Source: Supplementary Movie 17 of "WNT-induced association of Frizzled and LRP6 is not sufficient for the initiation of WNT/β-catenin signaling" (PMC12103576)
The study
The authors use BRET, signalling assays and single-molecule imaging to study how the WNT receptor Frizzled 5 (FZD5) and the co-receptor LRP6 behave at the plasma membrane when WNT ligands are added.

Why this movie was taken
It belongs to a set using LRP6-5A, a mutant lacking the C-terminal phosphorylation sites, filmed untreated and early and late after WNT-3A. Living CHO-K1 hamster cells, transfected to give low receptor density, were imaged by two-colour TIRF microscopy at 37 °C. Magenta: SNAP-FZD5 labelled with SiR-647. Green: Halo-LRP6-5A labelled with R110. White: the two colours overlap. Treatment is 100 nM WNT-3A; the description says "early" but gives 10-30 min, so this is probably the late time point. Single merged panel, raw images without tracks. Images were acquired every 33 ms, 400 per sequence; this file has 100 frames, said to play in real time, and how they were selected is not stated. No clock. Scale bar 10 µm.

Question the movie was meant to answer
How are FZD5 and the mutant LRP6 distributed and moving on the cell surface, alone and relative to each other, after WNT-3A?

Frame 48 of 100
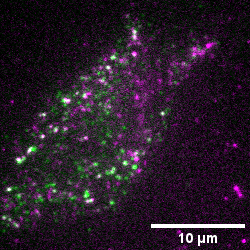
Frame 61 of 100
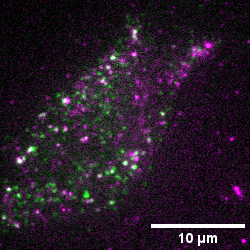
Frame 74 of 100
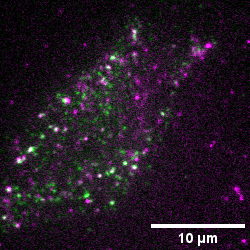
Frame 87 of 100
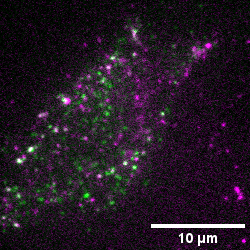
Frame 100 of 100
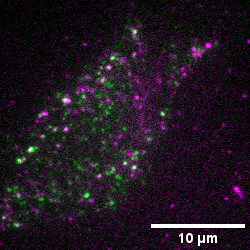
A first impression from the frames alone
Both receptors dim and recover together, repeatedly, at one fixed site. Seen: FZD5 and LRP6-5A each fall by about half over frames 63-68, recover by about 74, fade again after 79-81, and a spot containing both is visible again at frame 94. Two different dyes do not blink together, so a common cause is needed. Inference: a pit or vesicle carrying both receptors may move up and down in the evanescent field, or a small cluster may disperse and re-form. This would be the best single-site evidence here that FZD5 and the mutant share one physical structure.

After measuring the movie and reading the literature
One joint receptor flicker, cause not settled
At one of 90 shared spots in one cell, two labelled WNT receptors dimmed and then brightened within one frame of each other, once; they faded again separately, so the spot did not simply bob up and down, and a brief joint arrival cannot be told from coincidence.

What cannot be tested comes first: there is one event, at one of 90 shared spots in one cell, with no height, membrane or clathrin marker.

The spot at pixel (8,189) is a fixed cluster holding both receptors from frame 1. Over frames 66-71 both colours are low; FZD5 jumps at 72 and LRP6-5A at 73. The other shared spots are flat at that time, so this is not focus or lamp.

The rest of the first description fails. FZD5 fell at 62, LRP6-5A at 66. After the rise LRP6-5A drops at 76 and FZD5 at 80, and frame 94 is a weak FZD5 rise only. The joint behaviour therefore happens once. The red/green ratio moves from 0.8 to 1.6 to 0.5, which a structure simply moving in the evanescent field should not do.

Is the joint rise coincidence? My tests disagree. A step census expects 0.26-0.29 such rises by chance and finds one, and threshold counts give p from 0.15 to 0.92. A threshold-free test ranks this event far above all 90 sites (7.67, next 2.77; site-permutation p 0.012), and the two biggest rises start one frame apart, chance about 0.02-0.07 for a site picked by eye. The census does detect injected dips (20 of 22).

I put a brief joint gain of both receptors, by arrival or local re-gathering, at about 45%, and coincidence of dye steps at 37%. Green signal returns to the surroundings by frame 71 before the core brightens, which suits re-gathering; no incoming two-colour spot is seen, which does not. The paper's own trace shows dyes switching off and on, which suits coincidence.

None of the 4 other raw movies shows a dip and joint recovery at a fixed cluster beyond chance. Movie 15 has one joint appearance at a previously empty spot. Weak co-fluctuation of the two colours across sites exceeds shuffled pairs in 2 of 2 late WNT-3A cells and in 0 of 3 others counted; shared movement would explain it, and an uncounted, probably untreated movie also showed some.

The paper already reports co-confinement in small clusters with interactions of about 2 s. What is left is the timing of a single event, which does not show that the two receptors ride one bobbing structure.

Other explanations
1. Coincidence of independent dye steps (blinking, or separate entries and exits), about 37%. For: unequal off-times; 36 large magenta up-steps at 31 of 90 sites and 9 green at 9; Supp. Fig. 10B shows reversible off-on switching. Against: the p values of 0.01-0.07 above; this green up-step (49) is the largest in the movie (others 25-30).
2. Pit or vesicle changing height, about 8%. Against: magenta/green runs 0.78, 0.96, 1.34, 1.64, 0.48, where a height change should move both alike (established optics). The first dip alone would fit, and height plus blinking is not excluded. Clathrin plaques fluctuate in intensity without repeated budding (PMC2731173), but over seconds to minutes.
3. Lateral motion or a neighbour entering the aperture, about 9%. A second green spot lies about 7 px away and fits move up to 1 px; position-free fits give about the same step times.
4. Focus, lamp or display, <1%: neighbours flat.

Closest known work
PMC12103576 (opened, source) is nearest: same cell, fixed co-confined clusters, transient interactions and single-colour steps. Left as new: only the timing of one joint rise.
PMC2731173 (opened, passages): clathrin and AP-2 at long-lived plaques fluctuate in intensity; same kind of flicker at a fixed site, but coat proteins and slower.
PMC12095580 (opened, passages): LRP6 signalling needs AP2 and is proposed to cluster in clathrin structures; no two-colour flicker in passages read.
PMC4163645 (opened, abstract and keyword passages): dynamic Wnt-Fz-Lrp6 signalosome in zebrafish; confocal.
PMC5913388 (not opened, abstract): transient receptor dimers, 68 ms resting lifetime.

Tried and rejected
Pure coincidence was my first answer; the threshold-free and all-shift tests weakened it, so I lowered it. Focus or lamp: rejected. Pure height change: disfavoured by ratio. Pure dispersal within 8 px: green sum falls 8,300 to 6,200, so not simple redistribution inside that radius. Is the test blind? An injected shared 50% dip was found at 20 of 22 sites, adding r 0.45. Single-dye calibration failed: brightness of glass spots too broad. A sandbox folder I did not open, 'other14', was swept into a check: paired r 0.081 (p 0.011) and one loose threshold above chance (19 vs 11.2); not counted, and by folder number probably untreated Movie 1 (inference), so it would count against the late-WNT-3A specificity of the hint. Frame interval of the 100 frames is unknown; times are in frames.

